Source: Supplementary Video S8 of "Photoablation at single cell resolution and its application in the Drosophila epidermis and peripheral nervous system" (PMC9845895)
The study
The authors describe a method that uses a near-infrared femtosecond pulsed laser to target single cells in living Drosophila pupae, followed by confocal imaging. They apply it to epidermal cells and to cells of the tactile bristles, each made of a sensory neuron, a sheath glia, a Socket cell and a hair Shaft cell.

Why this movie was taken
It follows a differentiating tactile bristle and its surroundings after the laser was aimed at the Socket cell, at 40 h after puparium formation (780 nm, 70% power, one iteration, circular region about 2 µm wide). Magenta: nuclear RFP in bristle cells (neur-GAL4, UAS-H2B-RFP; one figure legend instead names UAS-RFP.nls). Green: Diap1-GFP, a nuclear reporter used to mark the epidermal cells. Panels, judging by the colours: left, merge; middle, magenta; right, green. Frames are 5 min apart; the printed clock runs from 0 to 115 min. Scale bar 5 µm. The frames do not label which nucleus was targeted.

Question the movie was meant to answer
How do the targeted cell, the other bristle cells and the surrounding epidermal cells behave over the two hours or so after the laser treatment?

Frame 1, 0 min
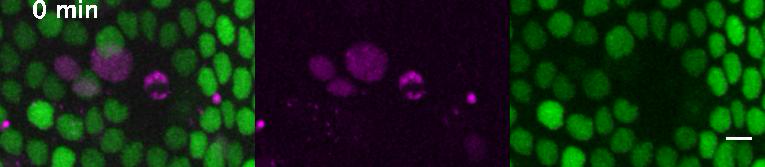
A tactile bristle is a four-cell sense organ built from one precursor lineage. The Shaft cell grows the hair, the Socket cell forms the collar around its base, and the sheath glia wraps the neuron that will report the hair's deflection. At 40 h after puparium formation these cells are differentiating within a continuous epidermis. In thoracic macrochaetes the Shaft and Socket cells become polyploid, the Shaft cell more so (PMC3368872), which probably supports their large secretory output. The experiment asks whether one of the four can be killed alone, and how its sisters and the epidermis respond.

One cell of the bristle has just been injured. Three H2B-RFP nuclei are evenly filled: a large one, probably the Shaft cell, and two smaller ones, probably neuron and sheath. The fourth, set apart, has its chromatin pushed into a bright broken rim around an empty centre. A companion 10-second recording in this study, matching this bristle and its neighbours, shows that nucleus evenly filled and second in size (about 39 µm²) before the laser, and hollow just after. It is therefore the target, and its size fits the Socket cell. Its outline is now only about 24 µm², so it has condensed as well as possibly bleached.

The surrounding epidermal nuclei are mostly smooth and intact, with Diap1-GFP varying from cell to cell. Few lie around the damaged nucleus, but a clearing about 11 µm across was already there before the laser, so it is probably largely the Socket cell's own body. It has since opened slightly, to about 12 µm, and one bordering epidermal nucleus is now only a dim blur. RFP specks were also present before the laser, so not all come from the dying cell.

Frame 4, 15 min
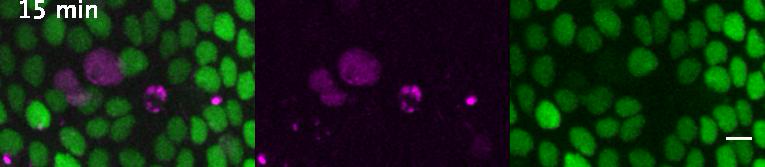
The targeted nucleus, probably the Socket cell's, is still deteriorating. Its H2B-RFP chromatin keeps a thick broken crescent around the hollow through 10 min, then appears by 15 min as separate clumps around the rim, within an outline that shrinks from about 24 to 20 µm². Photobleaching alone would not rearrange chromatin this way, so this strengthens the case for a dying cell, although a rotating nucleus could exaggerate the change. The nucleus has neither collapsed nor dispersed, and clumping alone cannot separate apoptosis from necrosis. It also shifts by 2–3 µm in the last step.

The other three bristle nuclei stay evenly filled, so damage has not visibly spread to the sisters. The two smaller ones draw closer together.

The epidermis begins to close on the injured cell. The nucleus-free clearing widens slightly at 5 min, to about 13 µm, perhaps as tension releases, then narrows to about 9 µm by 15 min, and its emptiest part halves in area. One epidermal nucleus travels about 6 µm around the presumed Shaft nucleus toward the injured cell, and others on different sides come in by 2–3 µm. Neighbouring cells are probably spreading into space the dying cell gives up, though without membrane labels the nuclei could be moving within their cells. The dim epidermal nucleus beside the injury is lost from view by 10 min; it may have sunk out of focus or been damaged.

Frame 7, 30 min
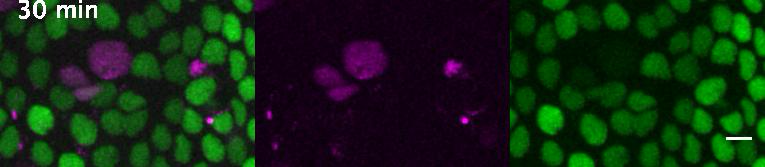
The epidermis closes over the dying cell's place while its nucleus, still probably the Socket cell's, leaves. The nucleus-free clearing shrinks from about 9 to 5 µm, close to the 3–4 µm gaps elsewhere. Epidermal nuclei come in by 2–4 µm from several sides, and the one rounding the presumed Shaft nucleus moves farthest, about 9 µm since 0 min. This is convergence from around the injury. In other work, epidermal cells next to an ablated abdominal cell also moved toward each other (PMC10104782); contraction or passive filling could drive it here, and no membrane label tells them apart.

The injured nucleus travels about 10 µm at a steady pace, away from its three sisters and in among the epidermal nuclei. Its H2B-RFP rim persists to 25 min as a thin, open, fainter ring, and by 30 min only a compact, irregular mass remains. The nucleus has probably condensed, though a turned or partly out-of-focus remnant could also look compact.

Passive decay would not carry a nucleus this far. Because the neighbours converge at the same time, they may be expelling the corpse. Alternatively, a phagocyte may be hauling it; hemocytes take up necrotic debris at pupal wounds (PMC6101747), but none is labelled here, so the carrier is unknown.

The sisters remain evenly filled, so damage still looks confined.

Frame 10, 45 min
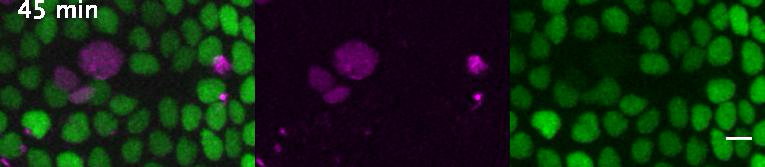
The dying cell's chromatin, still probably the Socket cell's, is being carried farther from the bristle rather than breaking down in place. The H2B-RFP remnant ends about 6 µm farther from the presumed Shaft nucleus, moving in uneven steps. It becomes lumpy and ragged by 40 min and rounder again by 45 min, so the earlier compaction was not simple, progressive condensation.

A second RFP fragment, separate from the remnant, also jumps about 3 µm by 35 min, changes shape, and ends closer to the remnant. Such irregular movement favours active transport, probably by an unlabelled phagocyte such as a hemocyte, although shifting neighbours could also push the debris.

The closure does not hold completely. Several bordering epidermal nuclei move back outward by 2–3 µm, mainly between 30 and 35 min, and the nucleus-free space widens slightly, from about 5 to 6 µm. Cells may be relaxing after converging, or an unseen cell body may be pushing in; a small change of depth could contribute. The three sister nuclei remain evenly filled and together, so damage still appears confined to one cell.

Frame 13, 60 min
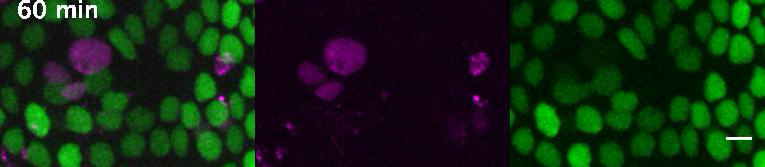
The dying cell's chromatin is now breaking into granules. The compact H2B-RFP mass nearly vanishes from the imaged plane at 50 min, leaving a faint haze, and at 55 min a round cluster of small grains lies about 2–3 µm from its last position, becoming more irregular and moving back by 60 min. The sisters and the nearby second fragment stay sharp throughout, so the whole field did not lose focus. However, a small cross-section of an epidermal nucleus also surfaces inside the clearing at 50 min only, so the tissue beside the remnant probably shifted in depth. The brief disappearance therefore need not mean that a phagocyte moved the corpse. Nuclear fragmentation, breakdown inside a phagocyte, or both would fit the granules, and the returning body could be different debris.

The epidermis beside the bristle is opening again: the nucleus-free space widens from about 6 to 9 µm. The three sister nuclei remain evenly filled and drift about 2 µm together, away from the remnant, so the bristle still holds as a unit. The epidermal nucleus that earlier came in around the presumed Shaft nucleus now retreats about 6 µm along it and elongates, as if squeezed between cell bodies. This retreat, together with the bristle's shift, accounts for much of the new space, so the early closure was not a stable seal, at least at the level of nuclei.

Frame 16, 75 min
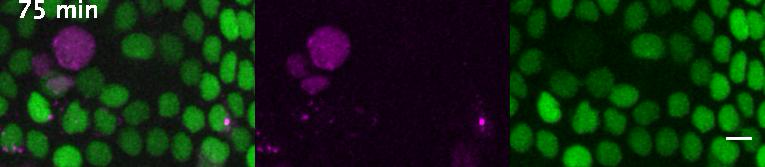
The dying cell's granular remnant disappears from the imaged plane, and the epidermis closes over the place it last occupied. The H2B-RFP cluster is gone by 65 min and stays absent to 75 min, while the sisters remain sharp. It may have been carried out of plane, perhaps inside a phagocyte, or it may have dispersed: in a companion recording in this study, another injured bristle nucleus became granular and then faded within 5–10 min without leaving its sisters' side. A smaller compact fragment dims at 65 min, then reappears and jumps about 5 µm, unless it is different debris. Diffuse, shape-changing bodies with weak RFP shift nearby, overlapping epidermal nuclei. They are possibly out-of-plane hemocytes, but unlabelled.

Epidermal nuclei flanking the remnant's last position move in by up to 4 µm, mostly by 70 min, and one narrows. This is local repacking; the clearing beside the bristle stays about 8–9 µm wide.

The three sister nuclei remain evenly filled and drift about 3 µm away from that clearing together. The formerly elongated epidermal nucleus rounds up as the presumed Shaft nucleus withdraws, supporting the idea that it had been squeezed.

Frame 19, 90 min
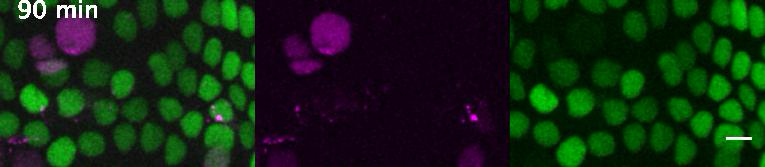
The epidermis is refilling the clearing beside the bristle a second time. The widest nucleus-free space falls from about 8 to 6 µm and its emptiest part shrinks by about half, while what remains shifts toward the presumed Shaft nucleus. An epidermal nucleus at its edge barely moves until 80 min, elongates by 85 min, then crosses to the far side by 90 min, about 6 µm in all and away from the presumed Shaft nucleus. This is the same nucleus that came in earlier and then retreated. A nucleus on the opposite edge shifts inward about 2 µm in the last step. Some space opens behind the first nucleus, but the clearing shrinks overall. A moving cell body or relaxing tension could drive this; without membrane labels neither can be confirmed.

The three sisters remain evenly filled, and between 85 and 90 min they move together by about 2–3 µm. Nearby epidermal nuclei shift almost as far in the same direction, so part of this is tissue or sample movement. The remaining compact RFP fragment travels about 4 µm, then doubles back as small granules gather around it, which fits phagocytic handling better than passive drift.

Two dim, broad RFP bodies at the field's edge stay nearly in place; at least these may be out-of-focus nuclei of neighbouring bristles rather than the hemocytes suggested earlier.

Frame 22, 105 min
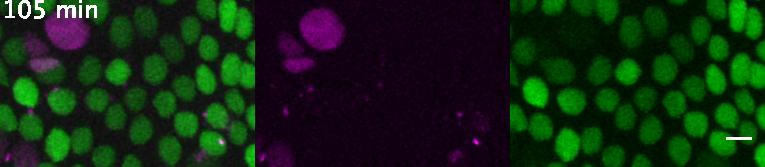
The epidermis completes its second filling of the clearing beside the bristle. The widest nucleus-free space falls from about 6 to 5 µm, only slightly wider than the 3–4 µm gaps elsewhere, and it reaches this by 95 min. A bright epidermal nucleus moves 2–3 µm into the space, mostly by 100 min, while nuclei on the far edge come in by 1–2 µm, and the spacing between facing nuclei falls from roughly 11 to 8 µm. Nuclei thus converge from opposite sides, though without membrane labels the force behind it is unknown.

The three sister nuclei stay evenly filled and shift about 2 µm together. Epidermal nuclei beside them drift similarly, so this is probably tissue or sample movement, not a response of the bristle.

RFP fragments keep separating, regrouping and jumping several micrometres. One circles the edge of an epidermal nucleus, and a string of granules breaks up within 5 min, which again suggests handling by motile, unlabelled phagocytes. One broad RFP body at the field's edge moves about 3 µm, becomes textured and then small and irregular. That weakens my reading of it as a neighbouring bristle nucleus; the other stays in place and still fits.

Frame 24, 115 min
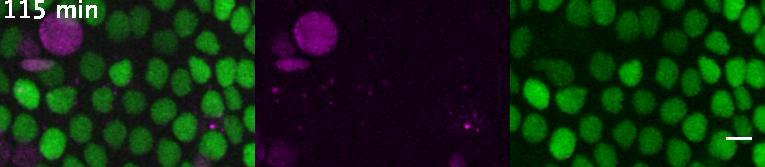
RFP debris is still being rearranged, while the epidermis beside the bristle stays filled. At 110 min RFP granules form a loose swarm beside an epidermal nucleus, and by 115 min they cluster around one brighter grain. Such a cluster would fit phagosomes inside one motile, unlabelled cell, though fragments overlapping epidermal nuclei leave engulfment by epidermal cells possible. Some granules may come from the dying cell, but separate RFP specks were there before its nucleus broke up, so their origin is uncertain. Nearer the bristle, specks become fainter and more numerous.

The epidermal nuclei hold their new spacing. The distance between the facing nuclei eases from about 8 to 9 µm, and one bordering nucleus moves outward by about 1.5 µm, yet the widest nucleus-free space remains about 5 µm. The clearing has therefore not reopened as it did earlier.

All three sister nuclei remain unfragmented; the smaller, dimmer one fades by about a fifth, perhaps drifting out of focus. The visible epidermal nuclei stay intact and keep Diap1-GFP. Over two hours, unmistakable nuclear destruction thus stays confined to one bristle cell, probably the Socket cell, although nuclear markers cannot show whether its sisters still function.

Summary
A tactile bristle's four cells arise from one lineage and work as a unit within the epidermis. Here one cell, probably the Socket cell, is destroyed while its three sisters' nuclei persist. At 0 min its H2B-RFP chromatin forms a broken rim around a hollow. By 15 min it is clumped, and by 30 min it is compact, having moved about 10 µm away among epidermal nuclei. It turns granular by 55–60 min and leaves the imaged plane by 65 min. Smaller RFP fragments continue to jump and scatter until 115 min, probably handled by unlabelled phagocytes; RFP specks existed before the laser, so not all belong to this corpse.

The epidermis responds quickly but not steadily. Its nuclei converge from several sides, and the nucleus-free clearing around the injury falls from about 12–13 µm to 5 µm by 25–30 min, while the corpse leaves. The clearing reopens to about 9 µm by 60–70 min, as the bristle shifts away and one epidermal nucleus retreats. It fills again to about 5 µm by 95 min and stays so. Gaps elsewhere are about 3–4 µm.

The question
The movie answers much of it. It clearly shows destruction of one bristle nucleus (0–60 min) and persistence of the others. The large presumed Shaft nucleus remains smooth at 115 min. The two smaller sisters are also unfragmented, although one dims and the other flattens by 90–115 min, perhaps through changing depth. Epidermal nuclei close in, reopen and close again (compare 0, 30, 60 and 95 min). Those in view stay intact and keep Diap1-GFP, but one beside the injury, already dim at 0 min, is lost by 10 min, so collateral damage there cannot be excluded.

A companion 10-second recording, matching this bristle, shows the targeted nucleus intact before the laser and hollow just after. It identifies the target nucleus, and its size suggests the Socket cell, but no cell-type marker proves it. How the cell died and who removed it remain unknown. There is no untreated time course, membrane label with the epidermal marker, or caspase reporter, and sister function is untested.

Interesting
The three sister nuclei move together, away from the injury. The presumed Shaft nucleus shifts about 11 µm, while a bright epidermal nucleus nearby shifts about 5 µm, so common drift explains only part. The Shaft's RFP signal also rises by about 40%, through continued expression or a change in depth. Losing the Socket cell may release tension, or normal development may move the bristle. Moderately sure of the movement relative to the epidermis, unsure of its cause; test with membrane labels, sham-irradiated bristles and junction cuts.

The corpse travels as the epidermis converges. In another of the study's movies an injured bristle nucleus stays beside its sisters, turns granular near 100 min and fades by 115 min, so travel is not inevitable. Hemocytes may carry this one, or converging epidermal cells may expel or engulf it. Unsure of the carrier; label hemocytes and epidermal membranes, then deplete hemocytes or block the engulfment receptor Draper.

The presumed Shaft nucleus has little Diap1-GFP, whereas one small sister nucleus overlaps GFP signal throughout. Much of that overlap is an epidermal nucleus, but at 115 min the sister's free end still carries more GFP than the Shaft. Bristle cells may differ in Diap1 expression, and thus perhaps in caspase sensitivity. Fairly sure of the low Shaft signal, less so of the sister; test with z-stacks, cell-type markers and untreated bristles.

